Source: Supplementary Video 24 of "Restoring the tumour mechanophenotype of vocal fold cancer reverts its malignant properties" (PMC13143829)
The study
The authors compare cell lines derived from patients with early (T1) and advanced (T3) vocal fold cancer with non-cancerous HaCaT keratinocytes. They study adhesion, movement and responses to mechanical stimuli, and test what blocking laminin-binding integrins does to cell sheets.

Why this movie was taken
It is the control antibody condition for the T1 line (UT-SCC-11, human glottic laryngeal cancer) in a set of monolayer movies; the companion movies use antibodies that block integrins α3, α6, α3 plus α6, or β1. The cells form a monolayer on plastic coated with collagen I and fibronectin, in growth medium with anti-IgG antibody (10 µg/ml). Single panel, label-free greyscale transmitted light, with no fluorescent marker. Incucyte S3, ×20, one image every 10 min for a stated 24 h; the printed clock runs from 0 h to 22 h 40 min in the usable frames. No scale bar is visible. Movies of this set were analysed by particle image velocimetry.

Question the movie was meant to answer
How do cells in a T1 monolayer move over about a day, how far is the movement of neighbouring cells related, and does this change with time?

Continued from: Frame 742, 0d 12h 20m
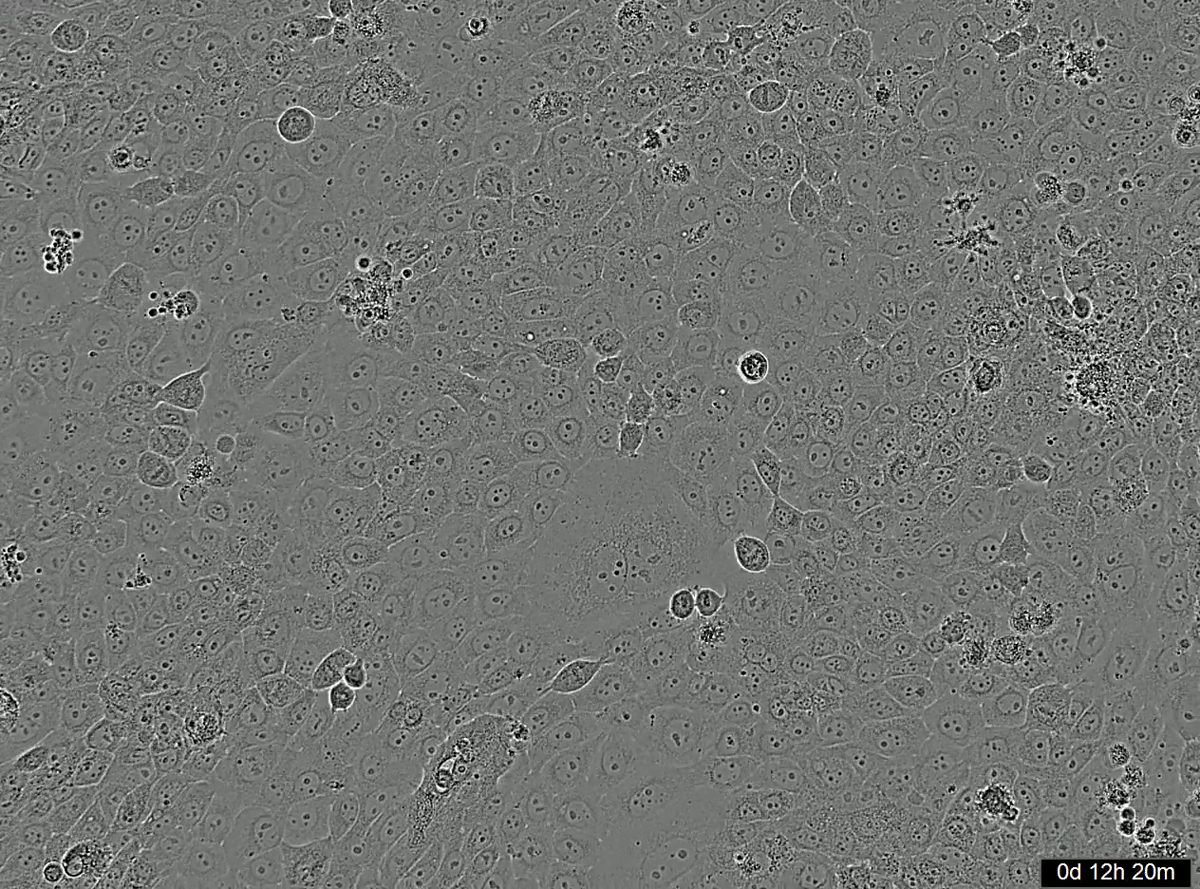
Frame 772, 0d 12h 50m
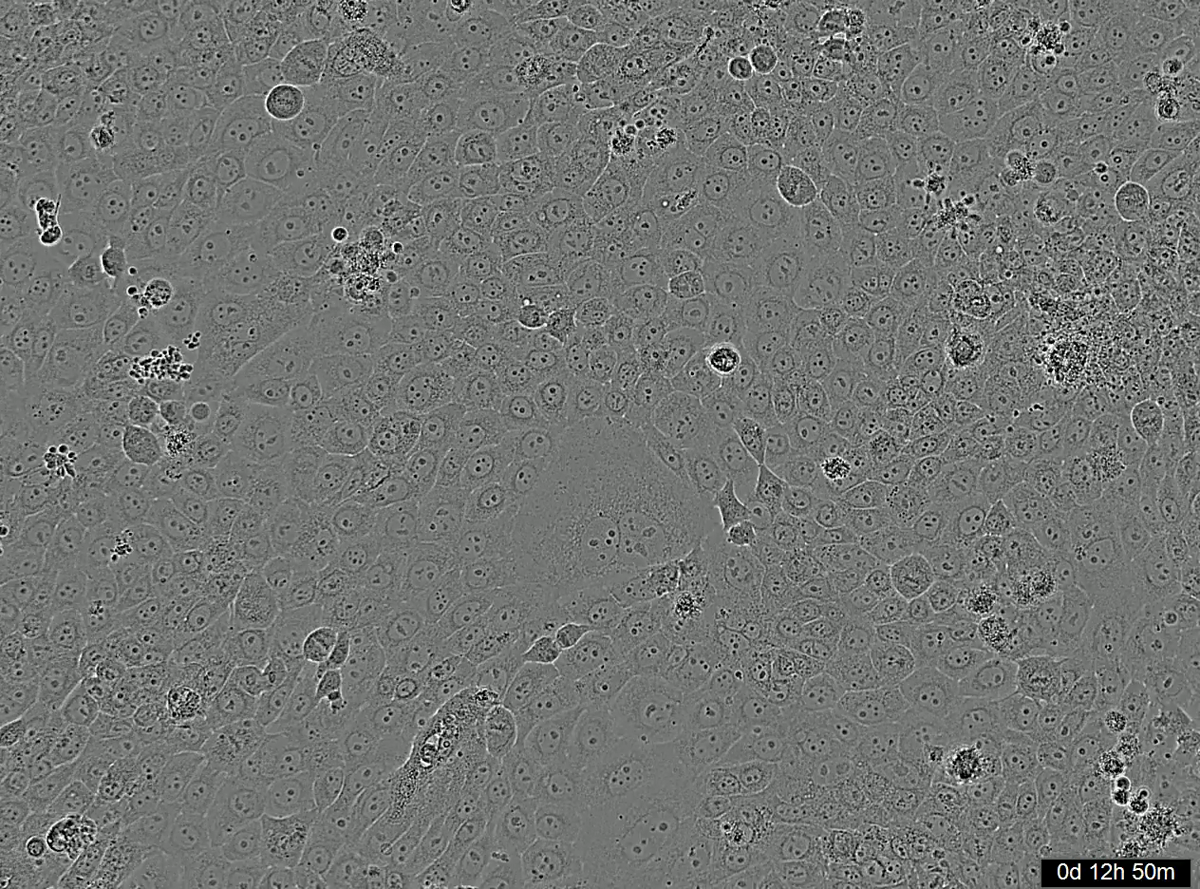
The T1 sheet stays fluid and moves up and left everywhere, but not equally. At the upper right cells go at least as far left as up; the giant cell and the tissue around it mainly climb, while the left side moves obliquely. A bright round body right of centre, left when a vesicle cluster contracted, slides left but barely climbs, slipping back over the cells beneath it, as expected of a corpse held loosely on top of the sheet.

Division keeps exchanging neighbours. A rounded cell beside the giant cell becomes a pair by 12h 40m and its daughters are spreading 10 minutes later; a plate-bearing cell at lower centre divides in the last 10 minutes. Of the three rounded bodies at lower centre-left, the two daughters respread together while their larger neighbour stays round, probably itself in mitosis.

Cell loss is abrupt. A granular cell right of the giant cell fragments by 12h 30m, then compacts; a triangular cell at the left becomes vesicles after 12h 40m. Both are probably apoptotic, and no lasting gap opens around them.

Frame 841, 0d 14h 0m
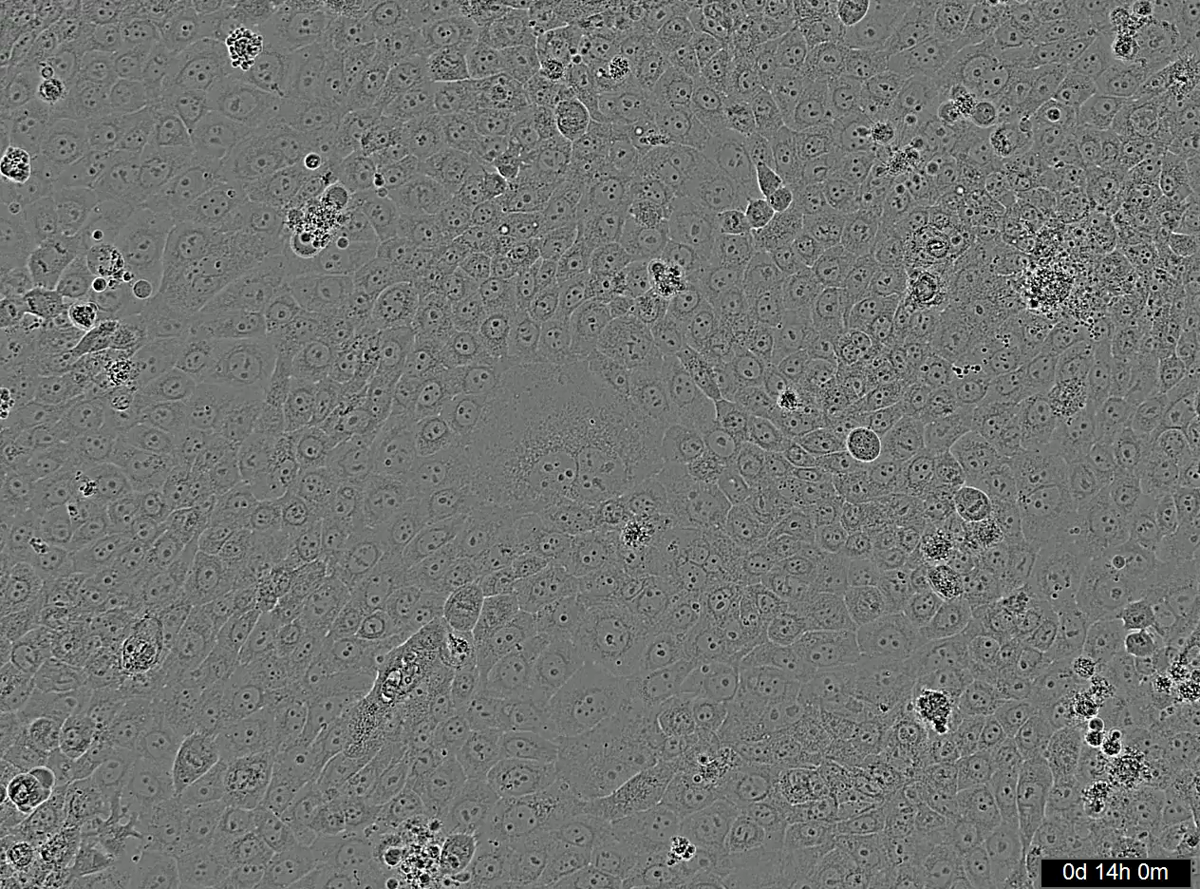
The T1 sheet keeps its fluid streaming at about one and a half to two cell widths in 70 minutes, so no slowing is evident. Headings now differ little across the field. The giant cell drifts clearly left as well as up, cells at the lower right still go more up than left, and the large granular patch at the far right mainly climbs. Borders stay closed, so the sheet is aligning without locking in place.

Mitotic timing varies. At the right, a cell with a chromosome plate becomes paired daughters by 13h 20m that have nearly flattened by 13h 40m; a neighbour below leaves spiky daughters that respread just as fast, probably from adhesions kept through division. Another, round since 13h 20m, remains undivided.

At the upper left, the cell that held plate-like chromosomes at 8h 10m is still round and breaks into vesicles after 13h 40m. More than five hours of rounding followed by fragmentation is what death after mitotic arrest would look like, though no marker confirms it. The bright corpse right of centre turns lumpy and now climbs with the sheet, so it has gained a firmer hold or been trapped between cells.

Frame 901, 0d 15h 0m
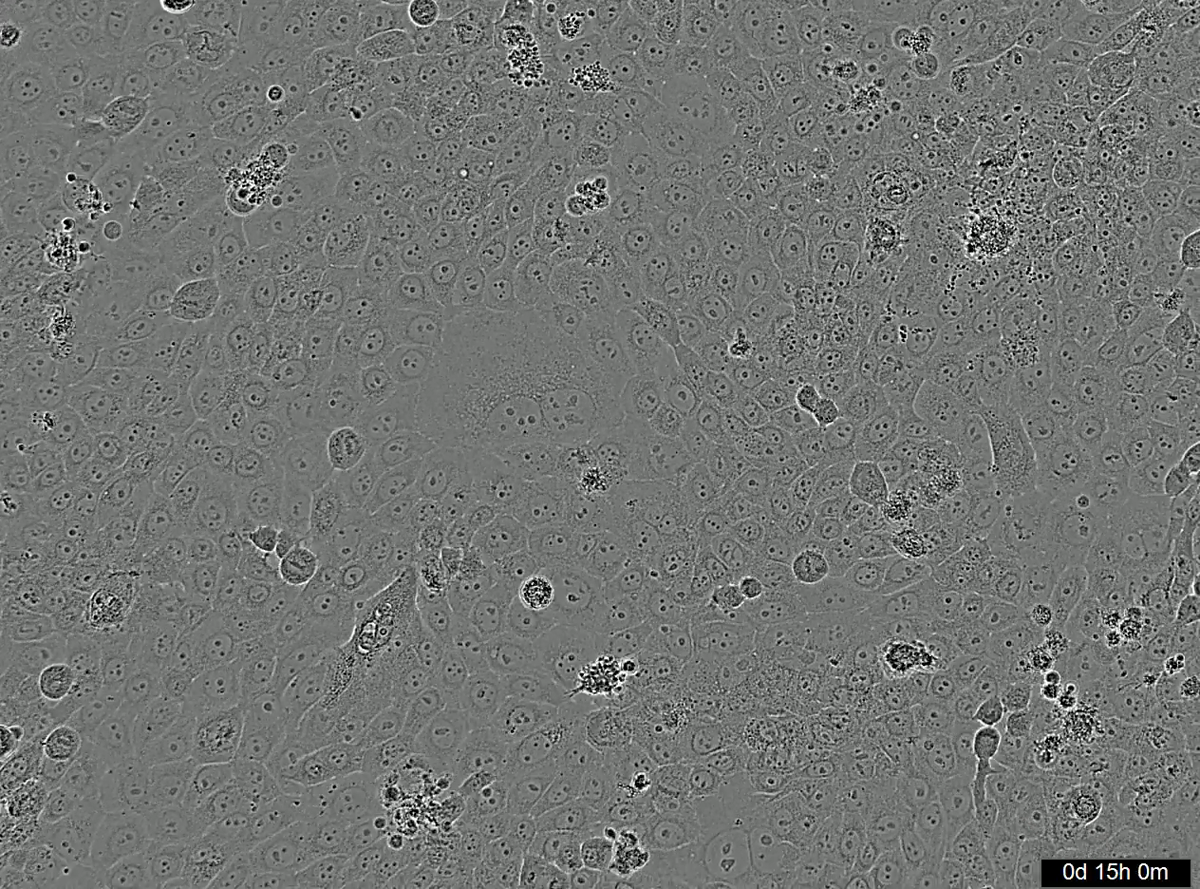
The T1 sheet keeps streaming as joined tissue, about one and a half cell widths in an hour, and the leftward component now extends across most of it. The large granular patch at the right, which had mostly climbed, goes slightly more left than up, and cells on the lower right go about as far left as up; only landmarks at the left part of the lower edge still climb more steeply. Neighbours thus share direction over many cells, but the shared heading drifts, as expected if junctions pass on traction while still remodelling.

Mitosis continues where cells are crowded. Two bright round cells right of centre stay single until 14h 40m and are pairs by 14h 50m. At the lower right, a teardrop-shaped cell divides in the last 10 minutes without rounding fully, one daughter keeping the long tail, probably a retained adhesion.

Death remains fast: a flat granular cell at lower centre becomes vesicles by 14h 10m, then contracts, probably apoptosis, and its neighbours leave no lasting gap. Near the centre, a bright, coarsely granular sphere appears on flat cells between 14h 50m and 15h 0m with no rounding cell before it, so it is probably a detached cell that settled from the medium.

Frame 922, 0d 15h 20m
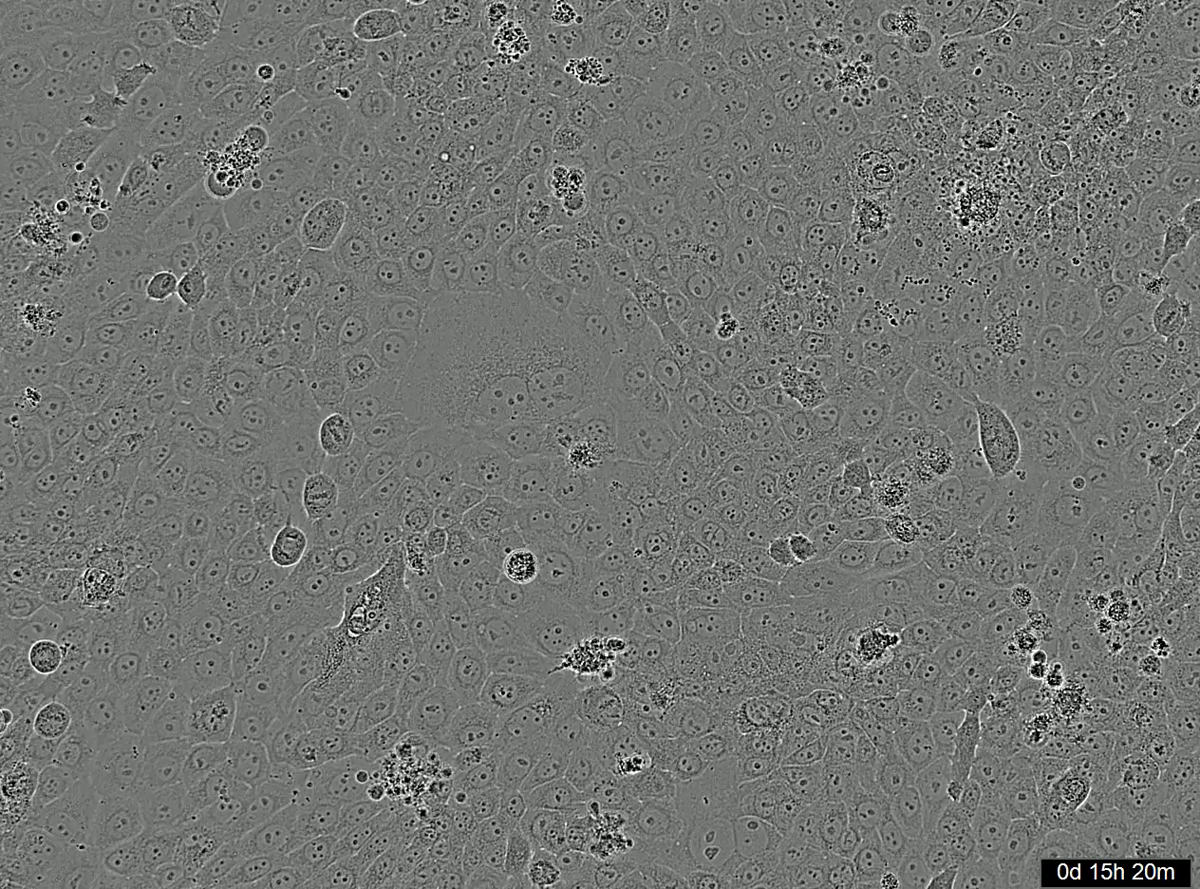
The T1 sheet is still streaming without slowing: landmarks shift about half a cell width in 20 minutes, matching the earlier pace. Regional steering persists. The giant cell and lower-left cells mostly climb, while cells at the upper left and a granular cell at the lower right go more left than up. Borders stay closed, so neighbours probably still share traction through remodelling junctions.

This is a busy moment for mitosis. Right of centre, a round plate-bearing cell and a polygonal neighbour both become pairs by 15h 10m and begin flattening by 15h 20m, while the pair above them respreads almost fully. At the left, one cell is paired by 15h 10m and another by 15h 20m. Three neighbours below and left of the giant cell show chromosome plates. A flat, granular cell at the right contracts into a spindle with tapered ends, probably rounding for mitosis, though simple retraction is possible. The teardrop cell's daughters flatten in a narrow line along the former tail, supporting retained adhesion there.

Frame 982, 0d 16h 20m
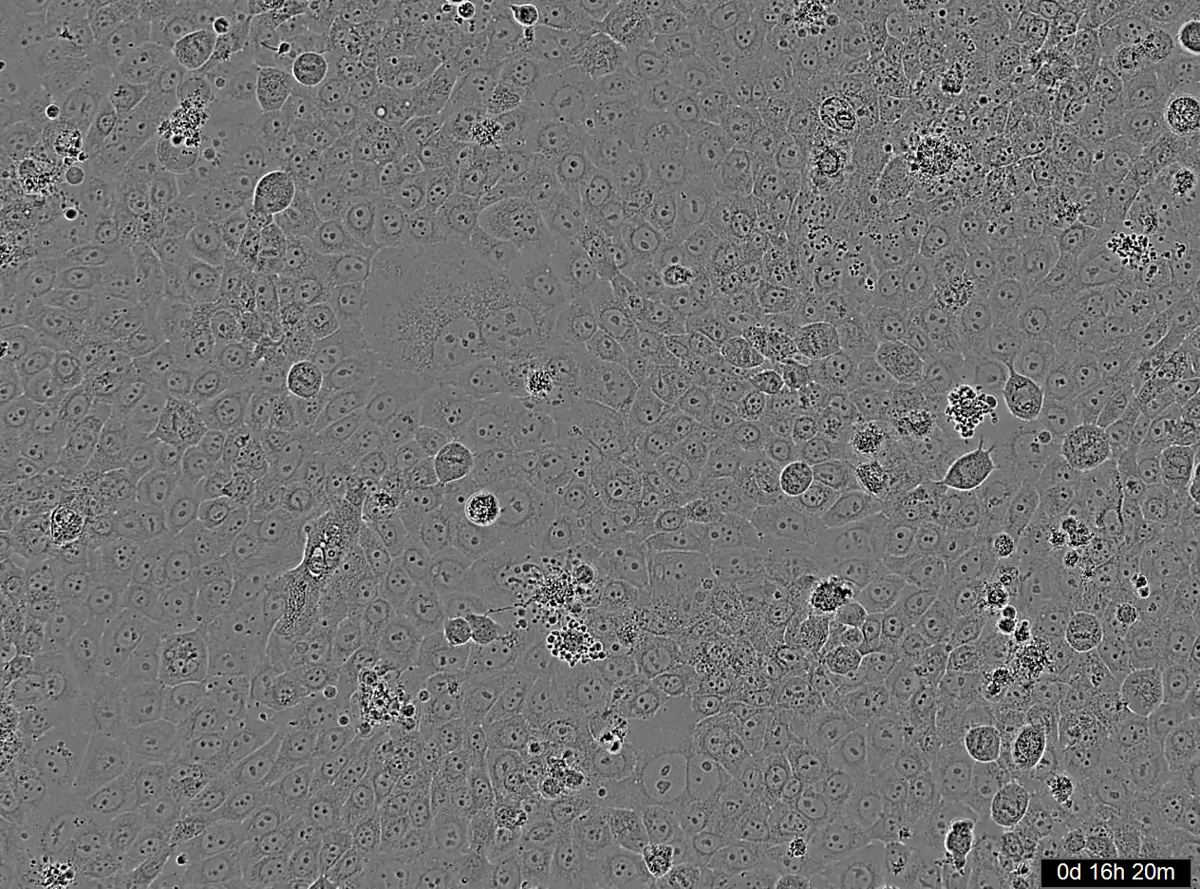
The T1 sheet keeps its pace and its shared up-and-left heading, about one and a half cell widths in an hour, without becoming more uniform. Cells at the upper left go more left than up, while those along the far left and lower left climb steeply, and the giant cell and the large right-hand granular patch lie between. The turn from one heading to the next is gradual, which fits traction shared over several neighbours through junctions that still remodel.

Mitosis and death remain closely interspersed. A lower-centre cell with a chromosome plate becomes a pair by 16h 10m. Of the three plate-bearing cells near the giant cell, two lose their round form by 15h 40m and leave spiky, respreading daughters, but the uppermost stays round, suggesting mitotic delay. Several cells at the right round up with retraction fibres.

The tapered cell at the right shortens, then breaks into vesicles by 16h 0m, so my expectation of normal mitosis was wrong; it probably died by apoptosis. A granular lower-centre cell also fragments by 15h 30m.

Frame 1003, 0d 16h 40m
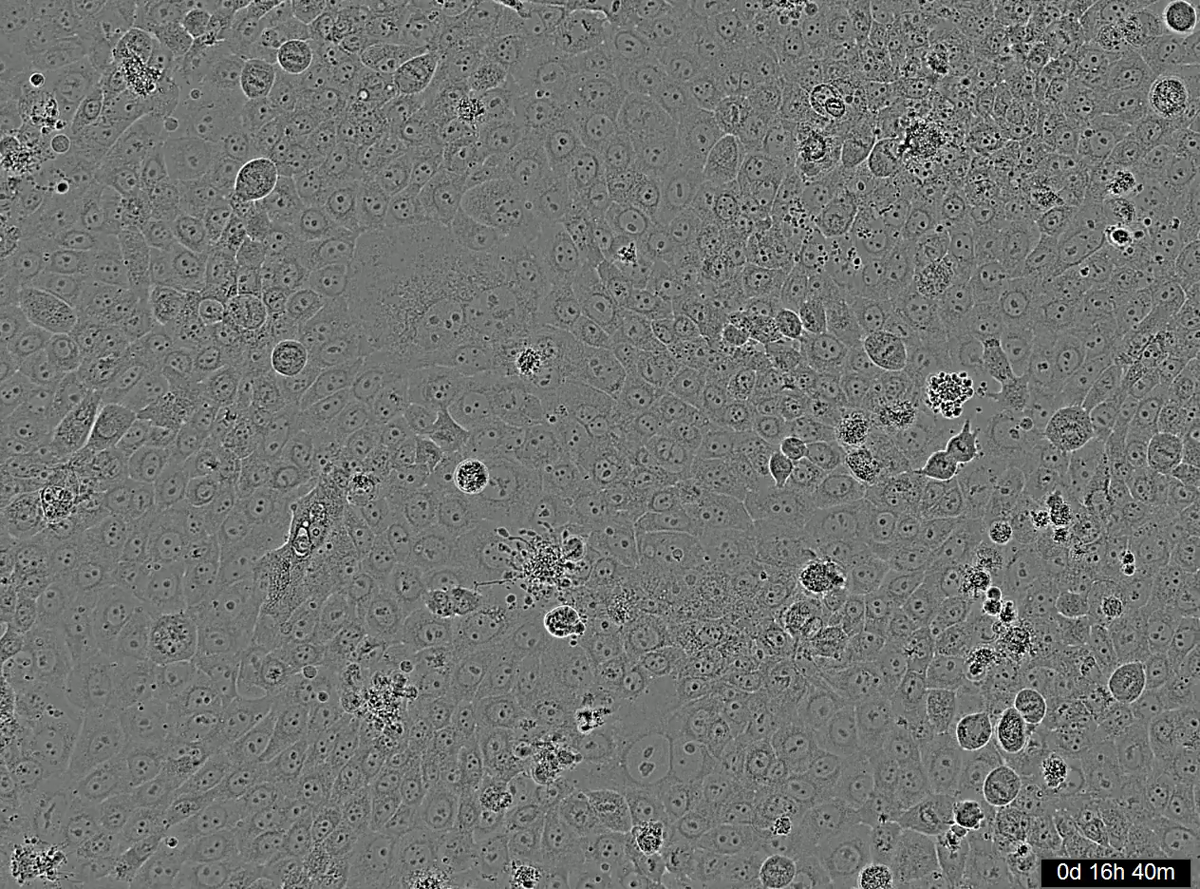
Mitosis peaks briefly within the T1 sheet, and cells that never fully let go of the matrix divide just as quickly as round ones. At the right, a plate-bearing round cell is in anaphase by 16h 30m and paired by 16h 40m. A cell nearby, tapered at both ends, cleaves into two joined daughters that keep its pointed processes. A tailed cell above it and a plate-bearing cell below are pairs by 16h 30m, with daughters already flattening by 16h 40m. A cell below the giant cell goes from separated chromosomes to spiky, respreading daughters in 10 minutes. Retained adhesions probably guide this fast respreading. The round cell at the giant cell's lower left still has not divided, strengthening the case for mitotic delay.

The sheet keeps its pace, about half a cell width up and left. Most landmarks now share that heading, although the left side climbs more steeply. At lower centre, one vesicle cluster contracts into a compact body, probably an apoptotic corpse, while its neighbour stays dispersed.

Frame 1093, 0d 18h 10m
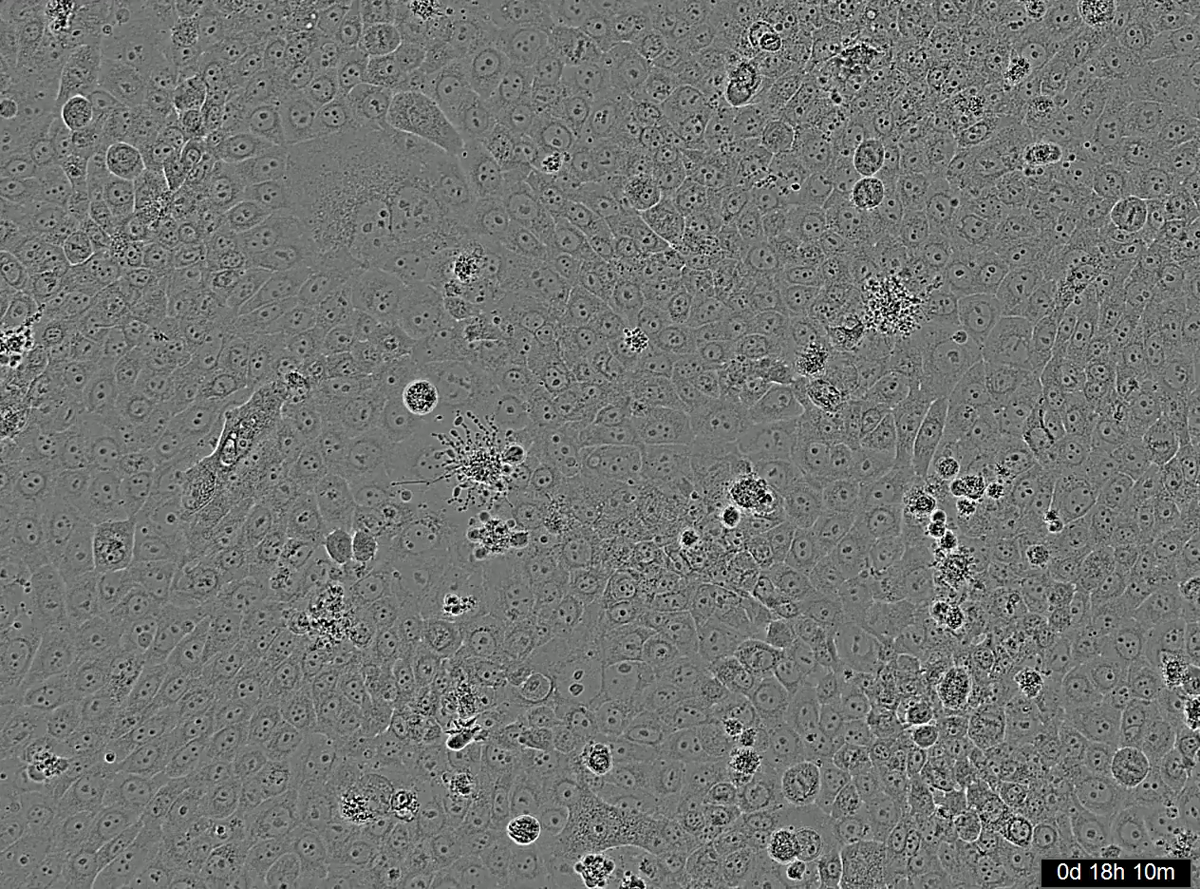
The T1 sheet keeps its pace, about two to three cell widths in 90 minutes, and most of it shares one heading. The giant cell, the far-left patch and landmarks at centre and upper right all move more up than left along nearly parallel paths. The lower right is the exception: intact cells and the remnants among them go more left than up, so this deviation belongs to the sheet and is not just loose debris slipping.

The lower-right mitotic wave completes. One round cell is already a pair by 16h 50m, several neighbours divide by 17h 20m, and most daughters have flattened by 17h 50m. At its right edge, one round cell gives three rounded bodies at 17h 20m, probably another tripolar division. One granular ovoid cell stays round throughout. The delayed cell beside the giant cell is in anaphase at 17h 10m and divides by 17h 20m, so its delay was not a terminal arrest.

The compact body at lower centre breaks back into vesicles from 17h 40m, so its earlier contraction was not the end of its breakdown. The surrounding sheet stays closed.

